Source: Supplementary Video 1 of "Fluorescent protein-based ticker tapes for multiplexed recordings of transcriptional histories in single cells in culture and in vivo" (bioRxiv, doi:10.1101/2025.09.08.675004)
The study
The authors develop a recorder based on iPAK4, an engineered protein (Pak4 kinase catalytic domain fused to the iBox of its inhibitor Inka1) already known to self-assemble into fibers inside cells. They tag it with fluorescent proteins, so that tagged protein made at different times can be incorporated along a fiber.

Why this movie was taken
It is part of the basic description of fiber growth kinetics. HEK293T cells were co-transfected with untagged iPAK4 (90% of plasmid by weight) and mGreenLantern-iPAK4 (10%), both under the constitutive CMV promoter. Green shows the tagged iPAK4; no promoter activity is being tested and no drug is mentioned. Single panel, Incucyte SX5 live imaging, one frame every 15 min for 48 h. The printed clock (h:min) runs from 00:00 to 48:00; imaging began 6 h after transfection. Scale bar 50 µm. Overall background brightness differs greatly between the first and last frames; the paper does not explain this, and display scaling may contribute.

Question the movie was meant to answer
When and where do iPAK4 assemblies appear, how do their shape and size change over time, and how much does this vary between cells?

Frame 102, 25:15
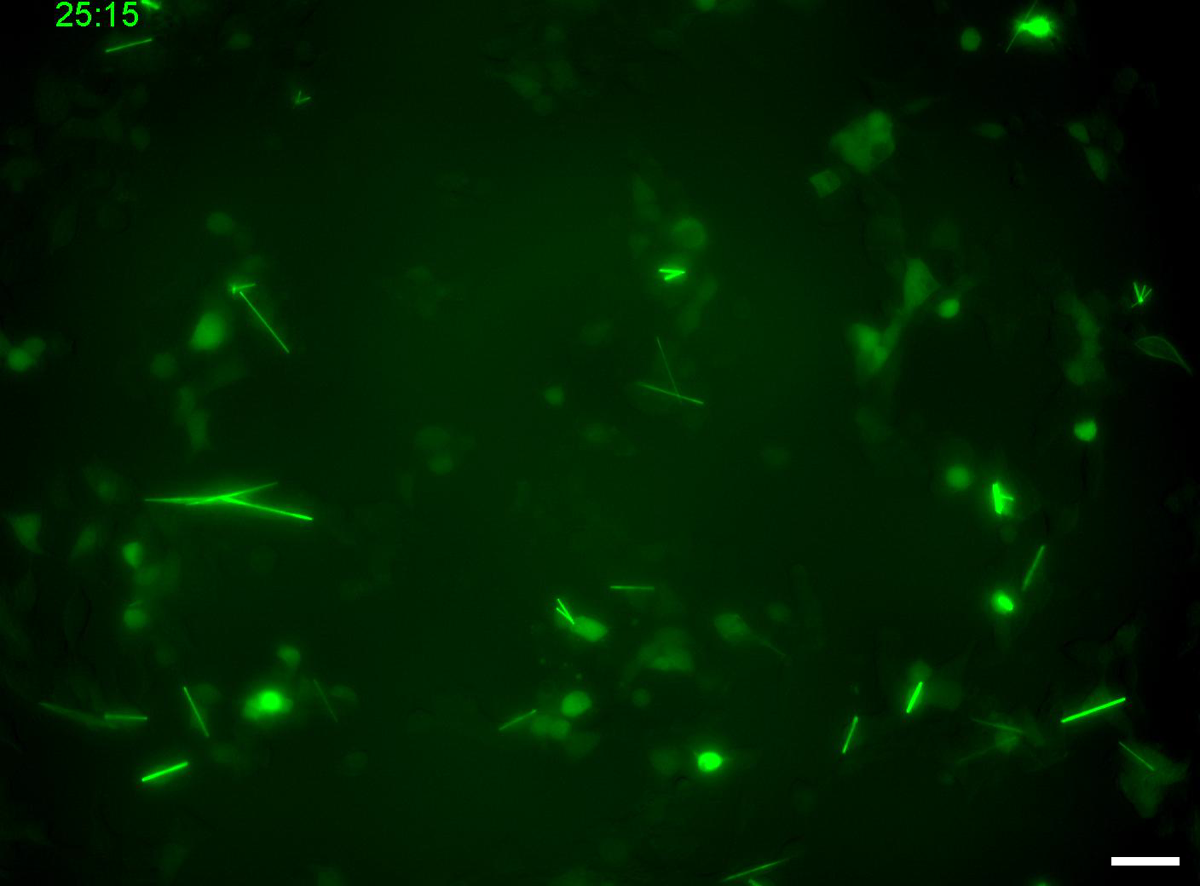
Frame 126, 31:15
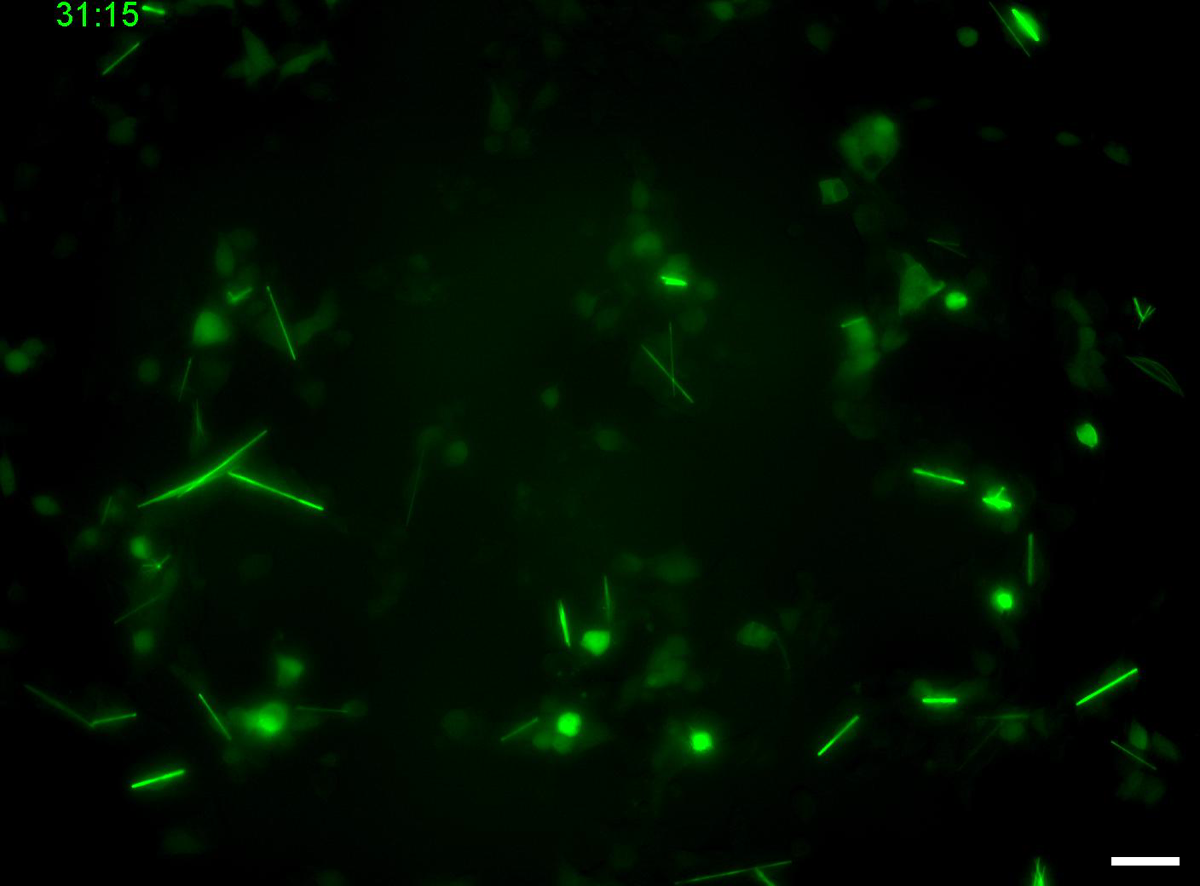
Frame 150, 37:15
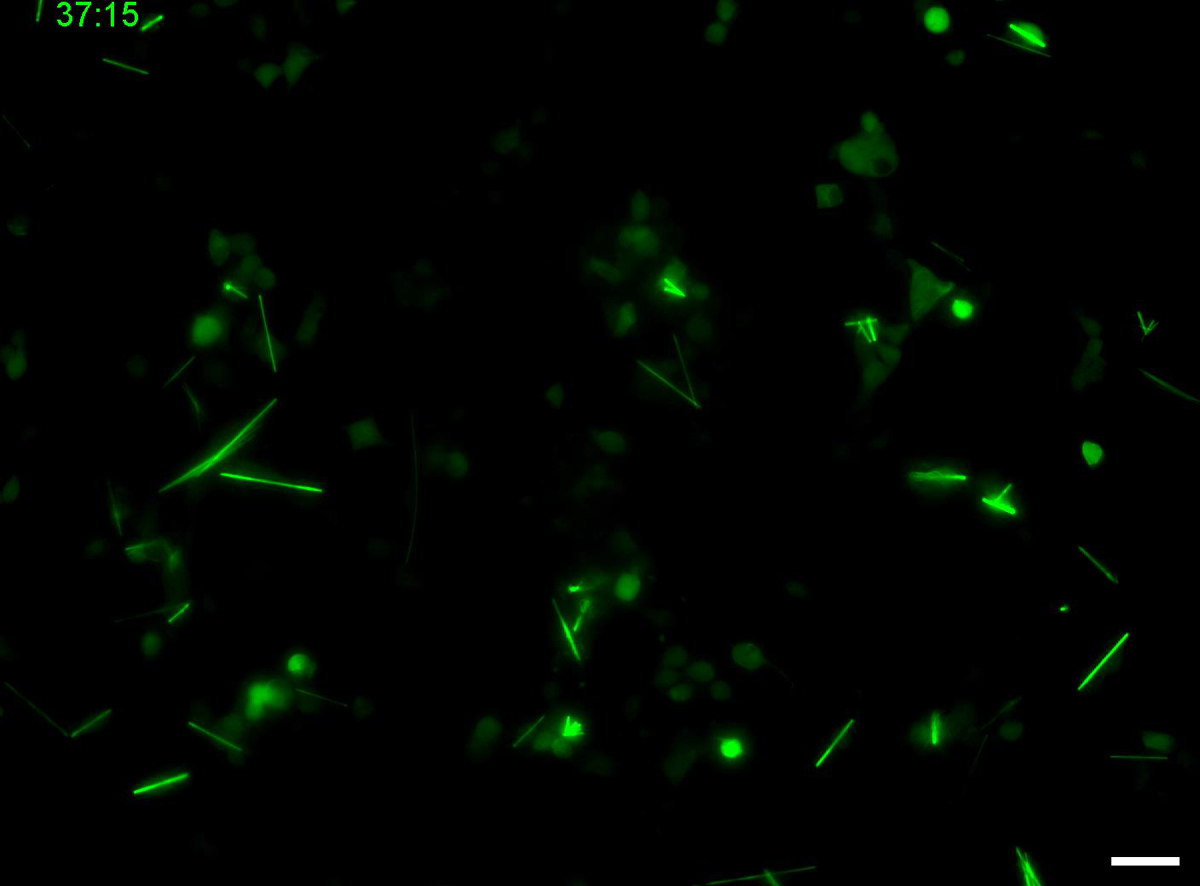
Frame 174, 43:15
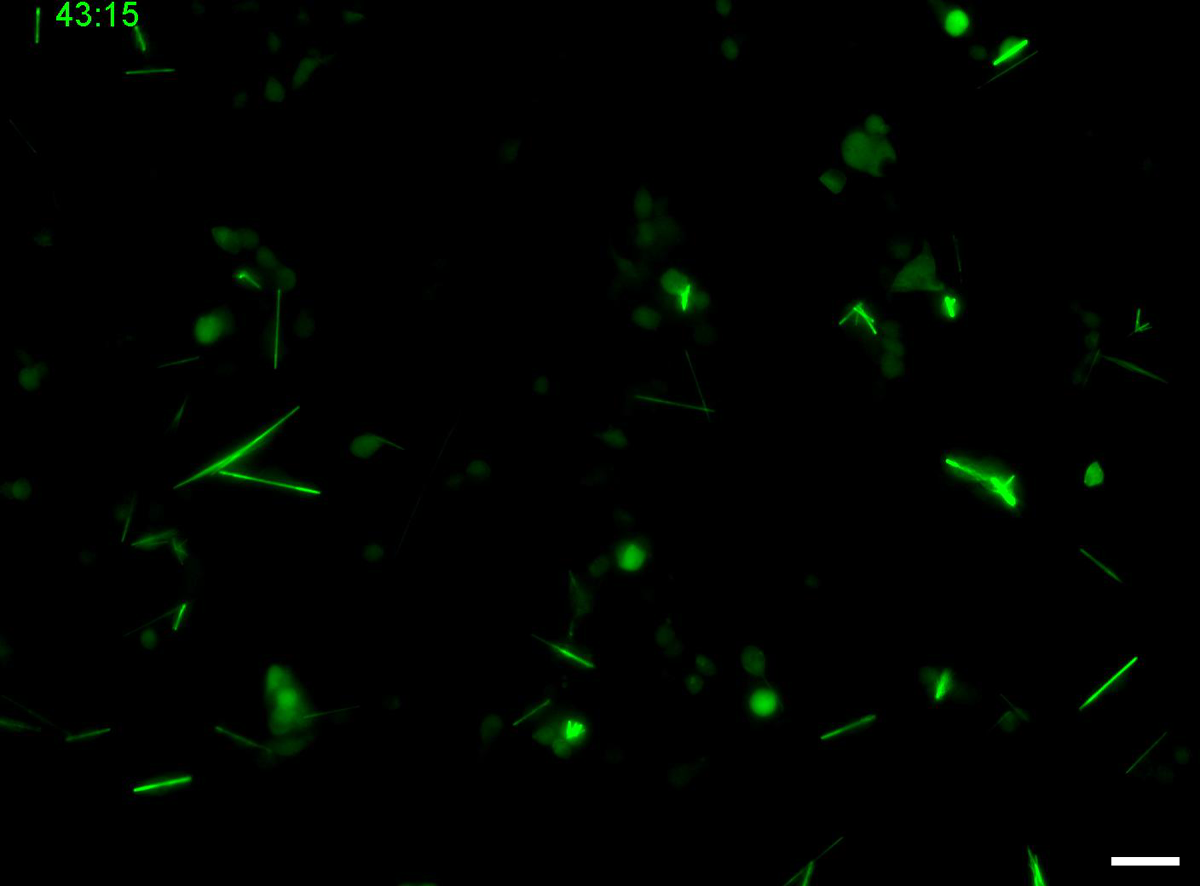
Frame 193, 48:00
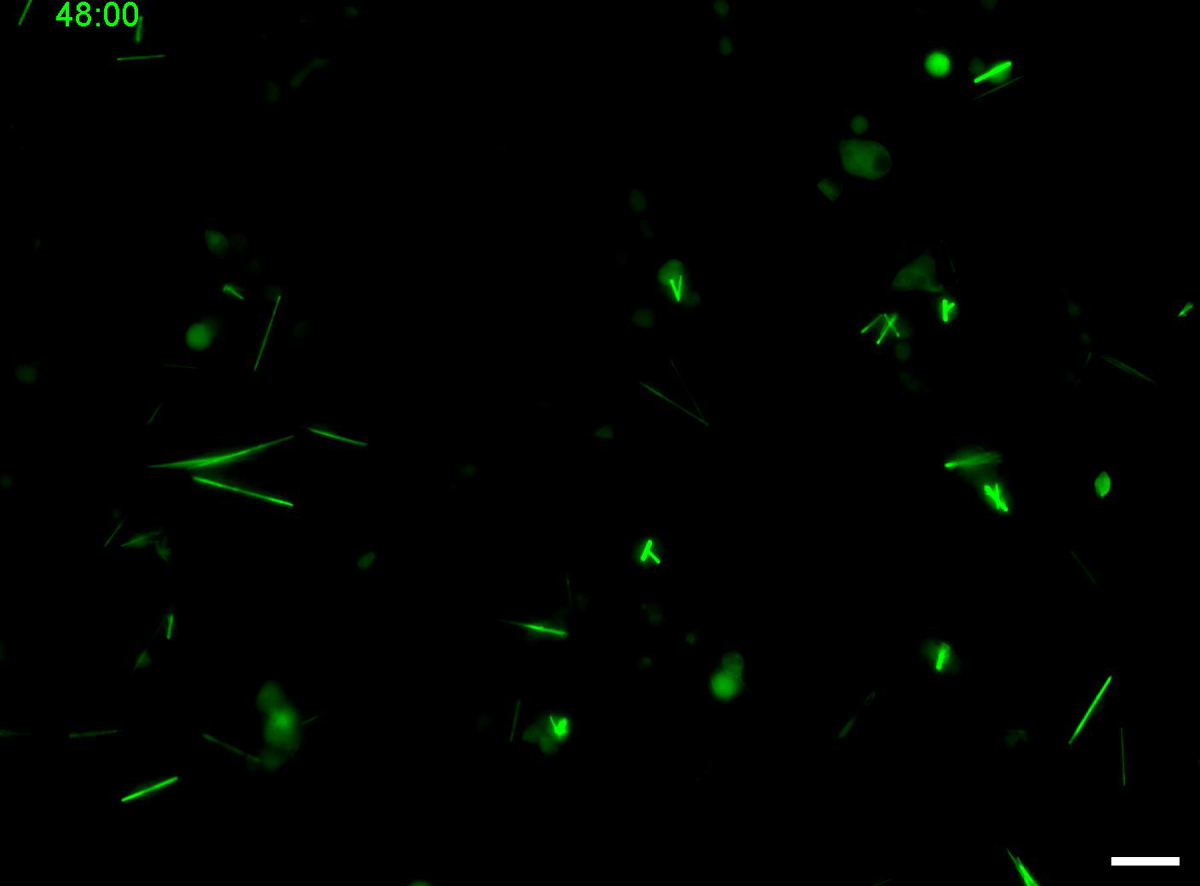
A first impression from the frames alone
A feathery sheath forms along an existing rod hours after its cell's haze had cleared. This cell made one clean rod at about 27:00 and lost its diffuse signal. From about frame 143 short side strands appear, and by frames 149-154 a feathery signal runs beside the rod. A simple one-nucleus model predicts that new subunits extend the old tips. Inference: the rod surface may seed new fibers (secondary nucleation), the rod may be fraying, or its tips may be blocked so that the refilled pool nucleates anew. Any of these would place late protein beside the tape instead of at its ends.

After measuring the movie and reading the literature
A protein rod opens into strands at one end
In one human cell, a needle-like protein assembly grew for about four hours, stopped lengthening, and then opened into a brush of fine strands, first at one end, for reasons this one-colour movie cannot show.

The cause cannot be tested here: the movie has one colour, one plane, no membrane or transmitted-light channel, and no companion movie. What can be established is a change of shape in one rod.

iPAK4 needles are meant to store time along their length, with late protein at the tips. This needle appears at frame 109 in a round bright cell and is clean to about frame 126. It lengthens about 2.2 µm/h and levels at 38-39 µm, breakpoint frame 126. At frames 129-134, earlier than first reported, its left end widens and strands show; by 153-157 it is a brush. Left width goes from 6.0 to 10.0 µm while the right end stays at 6-7 µm until frame 154. The middle widens too, and the right end reaches 8.0 µm at 155-157. None of three comparison rods widened lastingly, so display fading is not the cause. The cell's haze never vanished, so the idea of a cleared and refilled pool is not supported.

Later the rod appears to tilt and turn over, with the sharp end going from right to left and the brush following to frame 193. That the ends keep their identity is an inference across 15-minute gaps and a merge with the neighbour.

Is the brush old material or new? The evidence is divided. The left end's peak drops, as splitting predicts, but its line signal falls little more than in a comparison rod. Middle and right signal rise. Total signal rises about 10% at onset; it gains about 17% relative to one comparison rod and shows no trend against the other. Clipping and saturation limit all of these. I put splitting at about 45% and branching or new strands on the rod at about 35%.

Repeats: one rod measured, one more with a fanned end seen by eye, two assemblies splayed when first resolved. I did not count all rods and claim no frequency.

The paper reports length kinetics and that some cells hold several fibers or aggregates. Supplementary Fig. 11, the figure made from this movie, plots length alone. I found no mention of splaying. The nearest opened work shows the same material as in-cell crystals growing at both ends; lateral growth as a suspected spoiler of time order in another tape; and sheaf formation in non-protein crystals. The HaloTag-iPAK4 precursor was not available. What is left as new is one time-lapse of an iPAK4 rod opening into strands. Its effect on recordings is untested.

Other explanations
(a) New strands nucleating on, or branching from, the rod after it stops lengthening: about 35%. For: residual haze is a protein source; wavy strands beside the rod; middle widens too; total rises at onset and relative to LL. Against: begins at one end; no relative gain against LR. Not separable from splitting with one colour.
(b) Separate late fibers in the same cell packed around the rod: about 8%. For: the same field has cells with several fibers. Against: strands share the rod's axis and move with it to frame 155.
(c) Overlapping neighbour: about 5%. Against: the angular neighbour is resolved apart through frame 157 and the brush starts on the far side. Later merging weakens frames from 163.
(d) Tilt or local defocus: about 7%. For: tilt likely at 155-169, and could exaggerate the brush there. Against: separate strands resolved at 146-154 at full apparent length. Display scaling alone is excluded by narrowing comparison rods.
Cell rounding, crowding at the cell edge or death as the trigger: untested, no transmitted-light or membrane channel.

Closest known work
Nearest opened, by keyword passages: PMC4674680, PAK4-Inka1 in-cell crystals, hexagonal lattice, growth at both ends at 4.2 µm/h, often multiple crystals per cell. Same material and growth mode; passages found do not describe splaying.
PMC10188365 (opened by keyword): in 1POK tapes, unwanted lateral growth is hypothesised to coat the sides with later protein and spoil time order. Similar possible consequence; different protein, fixed staining, no splaying of a finished rod.
PMC11789549 (opened by keyword): sheaves from crystal splitting or non-crystallographic branching, including branching after end facets become less reactive. Same kind of shape change; metal-organic crystals.
PMC13102709: search opening only, not opened.
Reference 24 (the HaloTag-iPAK4 tape) was not found and not read; it may show this.
Left as new: a time-lapse of one iPAK4 rod going from compact to splayed in a living cell.

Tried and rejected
First crop used wrong coordinates and showed a different cell. A first tracker jumped to the bright neighbour; its numbers were discarded. Whole-pair intensity was not used as evidence of growth since it falls along with comparison regions. Real shortening at frames 155-164 was rejected because length recovers. Display fading was rejected because comparison rods narrow. My own earlier argument, that left-end dimming shows redistribution, was withdrawn on comparison with rod LL, which faded nearly as much.

